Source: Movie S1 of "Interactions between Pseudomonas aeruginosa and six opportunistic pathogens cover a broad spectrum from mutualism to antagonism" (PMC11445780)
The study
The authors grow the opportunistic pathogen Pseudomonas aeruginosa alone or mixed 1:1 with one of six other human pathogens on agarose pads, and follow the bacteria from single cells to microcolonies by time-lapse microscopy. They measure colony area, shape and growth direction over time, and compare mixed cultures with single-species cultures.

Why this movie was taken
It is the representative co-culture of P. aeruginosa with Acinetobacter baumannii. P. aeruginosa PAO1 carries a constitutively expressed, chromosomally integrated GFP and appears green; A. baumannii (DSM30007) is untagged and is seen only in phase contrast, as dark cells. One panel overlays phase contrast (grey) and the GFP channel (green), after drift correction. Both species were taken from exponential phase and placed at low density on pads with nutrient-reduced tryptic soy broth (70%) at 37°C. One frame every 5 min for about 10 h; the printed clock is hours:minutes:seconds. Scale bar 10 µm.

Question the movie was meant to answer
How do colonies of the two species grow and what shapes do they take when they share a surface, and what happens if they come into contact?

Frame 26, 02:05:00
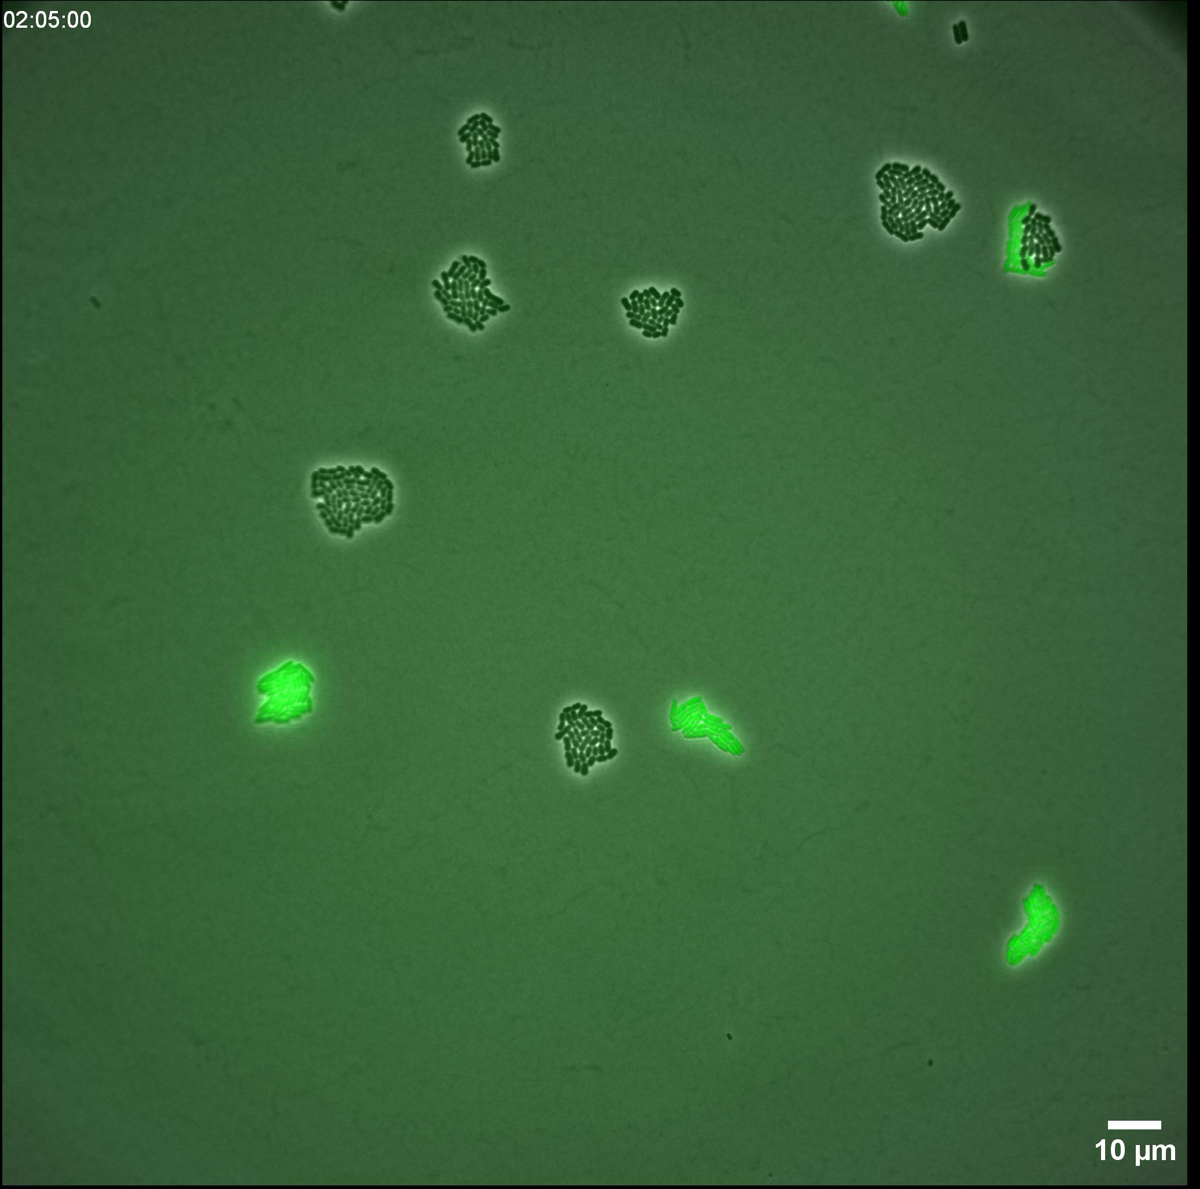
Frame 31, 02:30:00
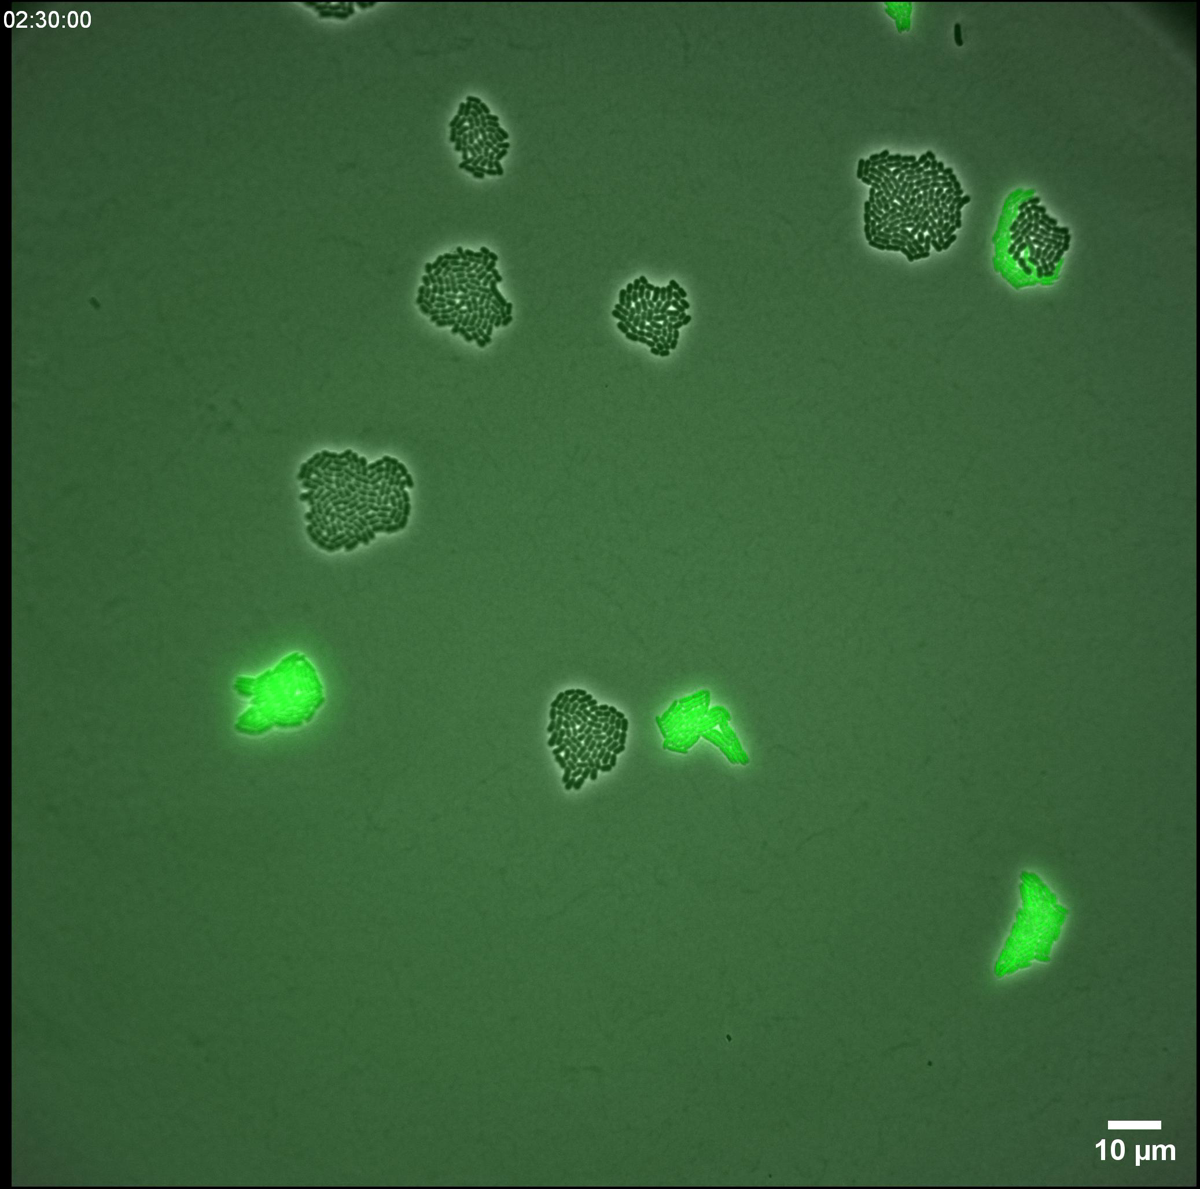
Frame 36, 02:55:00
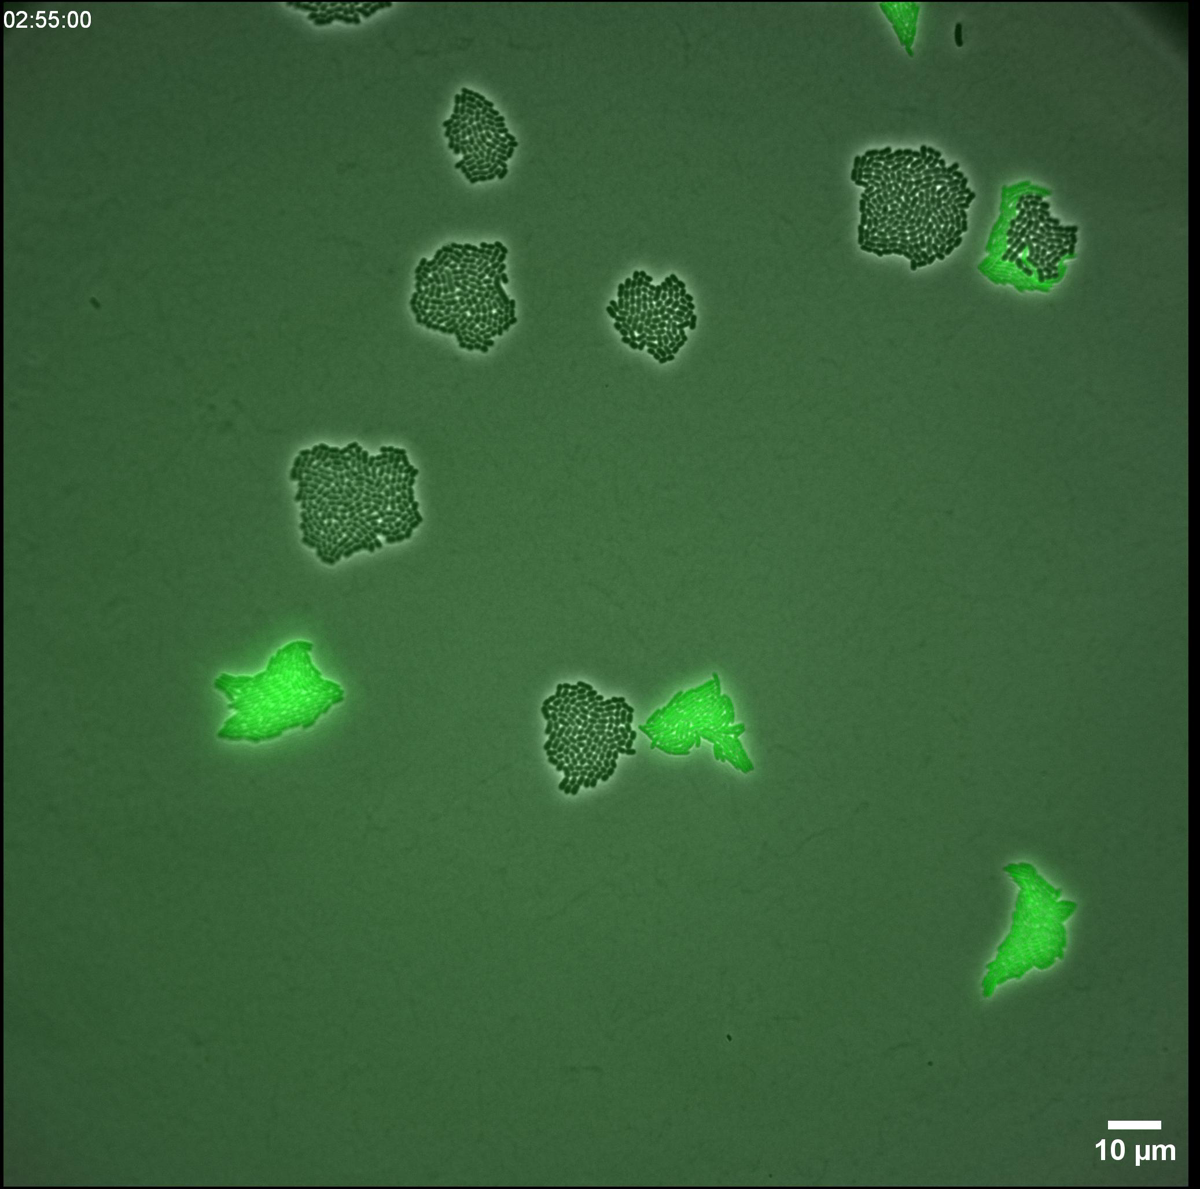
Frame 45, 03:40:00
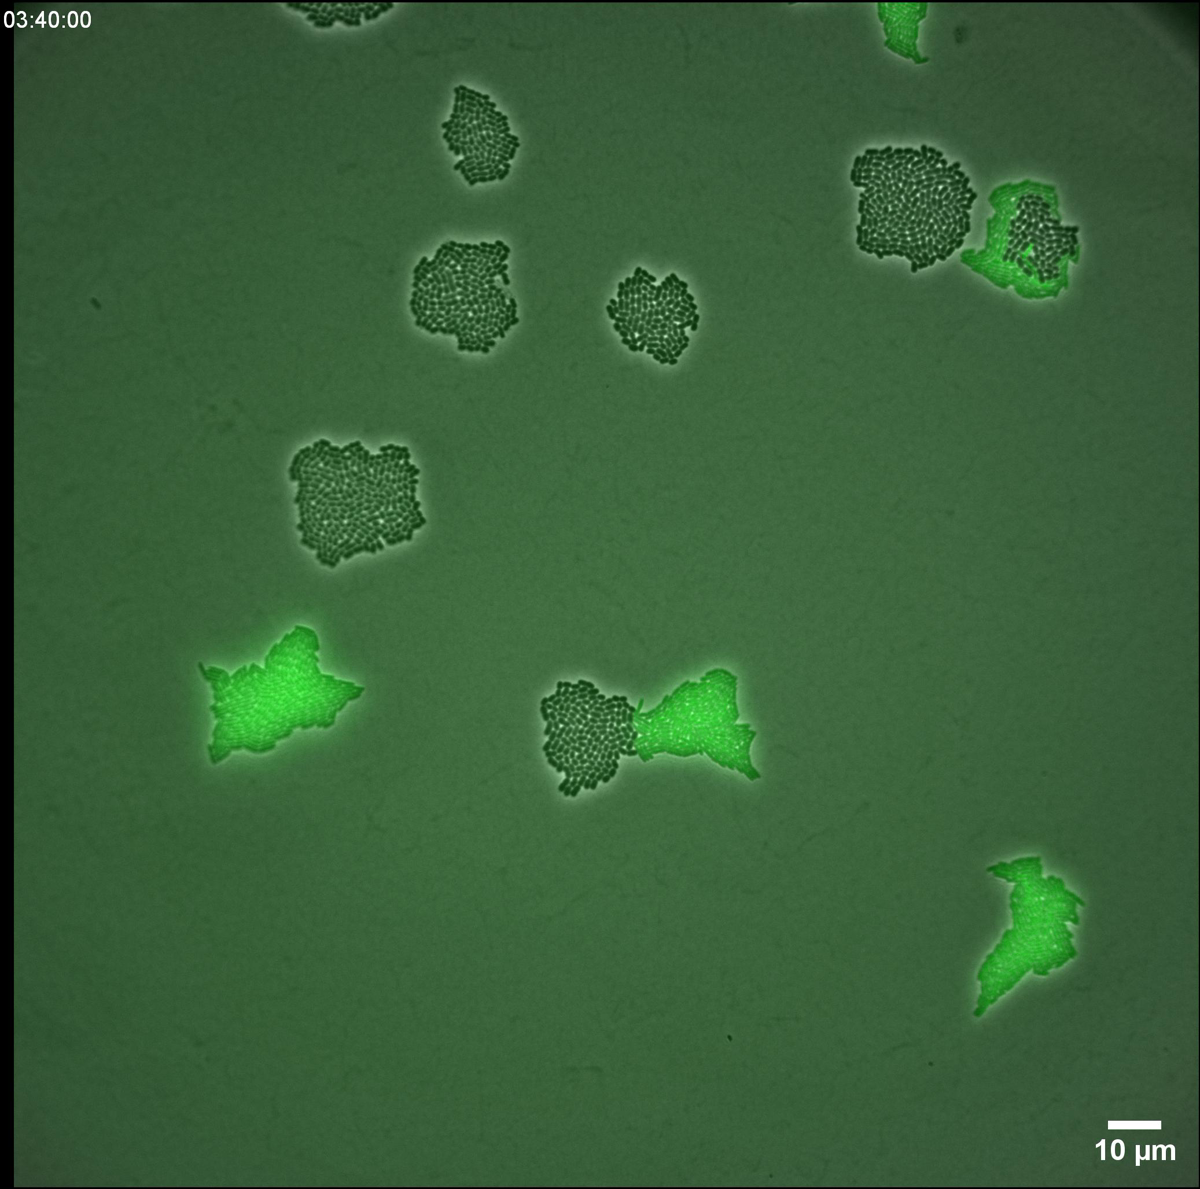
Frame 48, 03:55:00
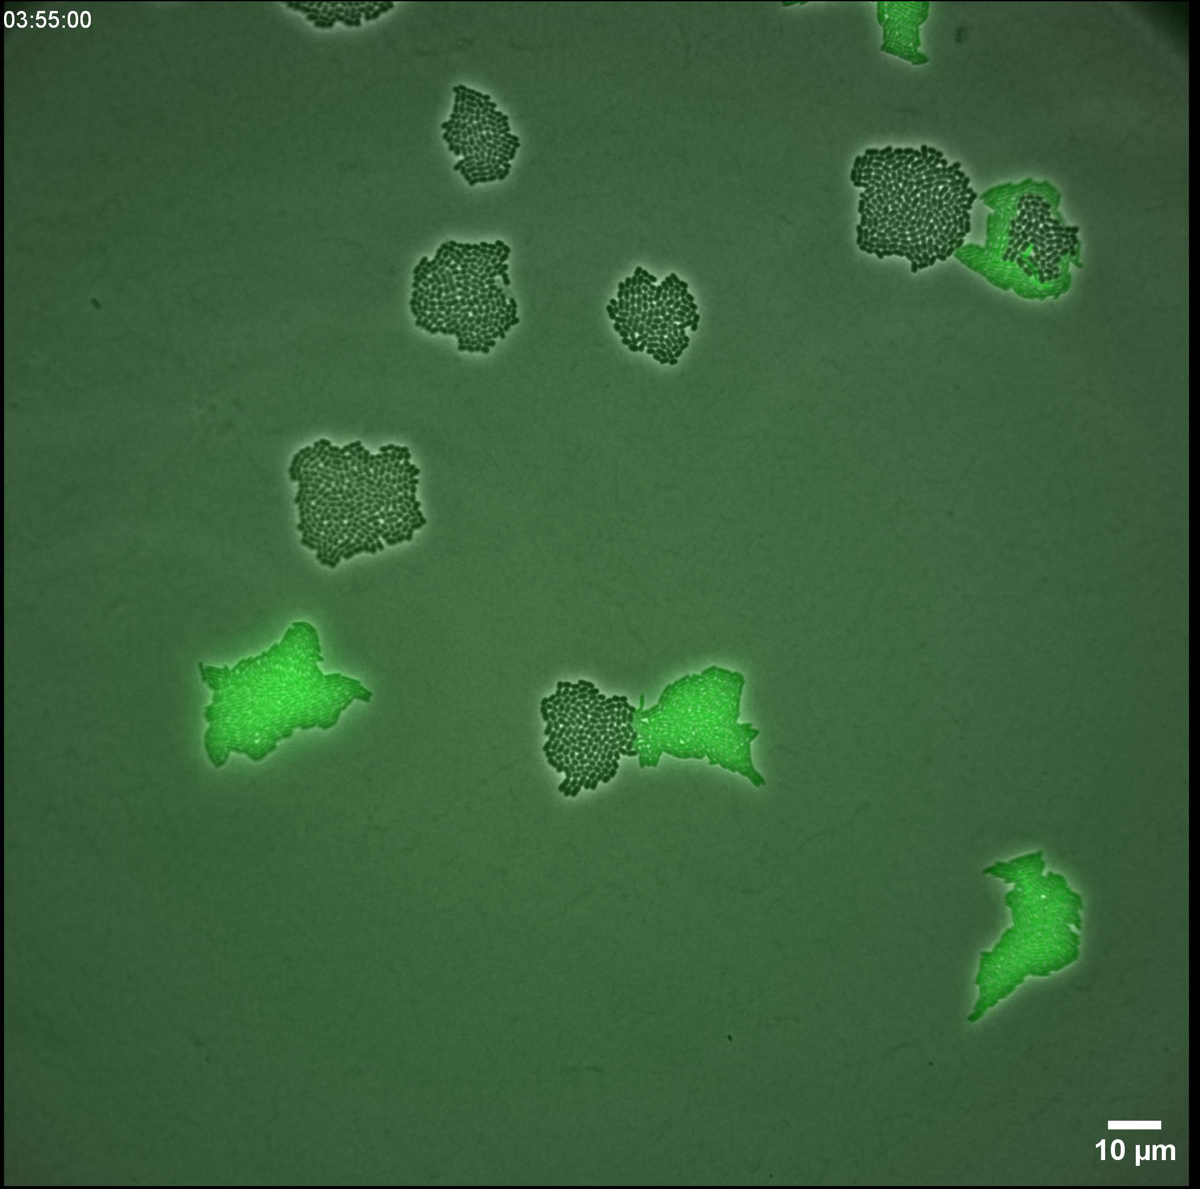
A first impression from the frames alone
A. baumannii patches of very different size arrest in the same time window, hours before P. aeruginosa and with free surface left. Frames: A. baumannii doubles in about 25 min around 02:30, slows by 02:55 and barely spreads after 03:20-03:40. The smallest and largest patches stop together, and so do patches touching P. aeruginosa and patches tens of micrometres away. P. aeruginosa keeps expanding until about 07:50. Inference: a stop independent of patch size and contact points to a pad-wide cue (oxygen, a nutrient, pH or a diffusible product) rather than crowding or contact killing. The species appear to cross different thresholds of the same change, or only A. baumannii senses it. Established: A. baumannii is a strict aerobe, and P. aeruginosa has high-affinity oxidases. Without the monoculture, the cause is open.

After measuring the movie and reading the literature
Acinetobacter patches of different sizes stop together
In one field, all six measured Acinetobacter baumannii patches braked within one frame (5 min) of each other about 2.7 hours in, before Pseudomonas touched them, and all three measured Pseudomonas colonies braked 15-20 minutes later but kept creeping for hours; the paper shows Acinetobacter alone levelling off at about the same time, so Pseudomonas is probably not the cause, which remains untested.

Two limits come first. No test of cause can be run on these files, and the patch that P. aeruginosa touched from the start could not be measured. The claim that touched patches stop with the others is therefore unconfirmed: the lower-centre patch was still separate at frame 31, and contact there and at the upper right followed the brake.

What is seen is a field-wide stop. Six of six measured A. baumannii patches fell below half their peak growth rate at 2.67 or 2.75 h, one frame apart. Five with whole outlines ended at 172 to 424 um2, doubling in 24-27 min at 2-2.5 h and 68-78 min at 2.5-3 h, then nearly flat after 3.5 h. There is no trend with distance to P. aeruginosa, from about 20 to 105 um. Size is not perfectly neutral: the largest patch braked one frame early and the smallest reached 95% of its area last, by up to 20 min. Cell counts stopped in 3 of 3 patches, and bare agarose remained, so crowding and layering are unlikely.

The reader missed that P. aeruginosa brakes too. Three of three colonies fell below half-rate at 3.0 h, then kept growing more slowly to about 7.5 h. So it is not only A. baumannii that senses the change. One colony in each of three other movies also brakes, at 2.25, 3.67 and 4.5 h. In the E. coli movie the two species began slowing together but reached half-rate more than an hour apart, so a shared brake is not a rule.

The paper holds the decisive control. A. baumannii alone levels off at about 2.5-3 h at similar area (Fig 2), as in co-culture (Fig 3B), with fitness unchanged by P. aeruginosa (p = 0.8913). By the reader's own criterion, P. aeruginosa is probably not the cause. A shared gas is not excluded, because both pad types sit in one sealed frame.

The cause is inferred: loss of a preferred nutrient or falling oxygen that A. baumannii cannot grow past and P. aeruginosa can. Air channels and later P. aeruginosa growth argue against plain suffocation; the GFP slowing is confounded by saturation. An A. baumannii timer remains possible.

The early plateau is already plotted by the authors. Only the per-patch timing and the near-coincident P. aeruginosa brake, in one field, are additional, and both are what a changing shared medium would give. Figs 1, 5 and 7 were read by legend only. Interest is low.

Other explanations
1) A. baumannii timer set by inoculum history: for, one shared culture and the same plateau in monoculture; against, P. aeruginosa brakes in the same window, which would be coincidence. About 10%; not tested. 2) Diffusible or volatile product of P. aeruginosa: for, field-wide stop; against, no distance trend from 20 to 105 um (five patches only) and same plateau in monoculture; a volatile through the shared frame is not excluded. About 7%. 3) Temperature, light or focus disturbance acting on both species: none seen around the brake; the flash at frame 55 is later. About 5%. 4) Contact killing or crowding: contact was not present in 6 of 6 measured patches when they braked, edges were free; whether contact adds anything is untested because the early-contact patch was not measured. Under 2%. 5) Hidden growth in a second layer or shrinkage: cell-count proxy stops in 3 of 3. About 1%.

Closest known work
Nearest and opened: PMC11445780 (source), the same early plateau in mono- and co-culture as mean curves. Left as new: only per-patch timing in one field (6 of 6) and the near-coincident P. aeruginosa brake (3 of 3). PMC8426923 (opened, selected passages): same lab's pad assay with P. aeruginosa and S. aureus, air channels and sealed coverslip; reports growth effects before contact; a simultaneous arrest is not described in the passages read. Abstracts only, not opened: PMC3073907 (oxygen declines under sealed coverslips on agar pads; the ordinary mechanism), PMC7809481 and PMC6814747 (P. aeruginosa uses carbon sources in order, a possible reason for brake then slower growth), PMC10967770 (P. aeruginosa vesicles inhibit A. baumannii; rival), PMC12375414 (A. baumannii amino-acid competition).

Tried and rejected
First segmentation returned nothing, rewritten in a check. Phase outlines of two P. aeruginosa colonies broke up after 3 h; replaced by GFP outlines checked by eye. Outlines of B. cenocepacia, E. faecium and S. aureus were contaminated by P. aeruginosa or clipped and are not used; the E. coli outline was checked only in its last frame. GFP slowing as evidence of low oxygen rejected for display saturation. My own earlier wording that contact makes no difference is withdrawn: contact came after the brake. Searches found no direct match.

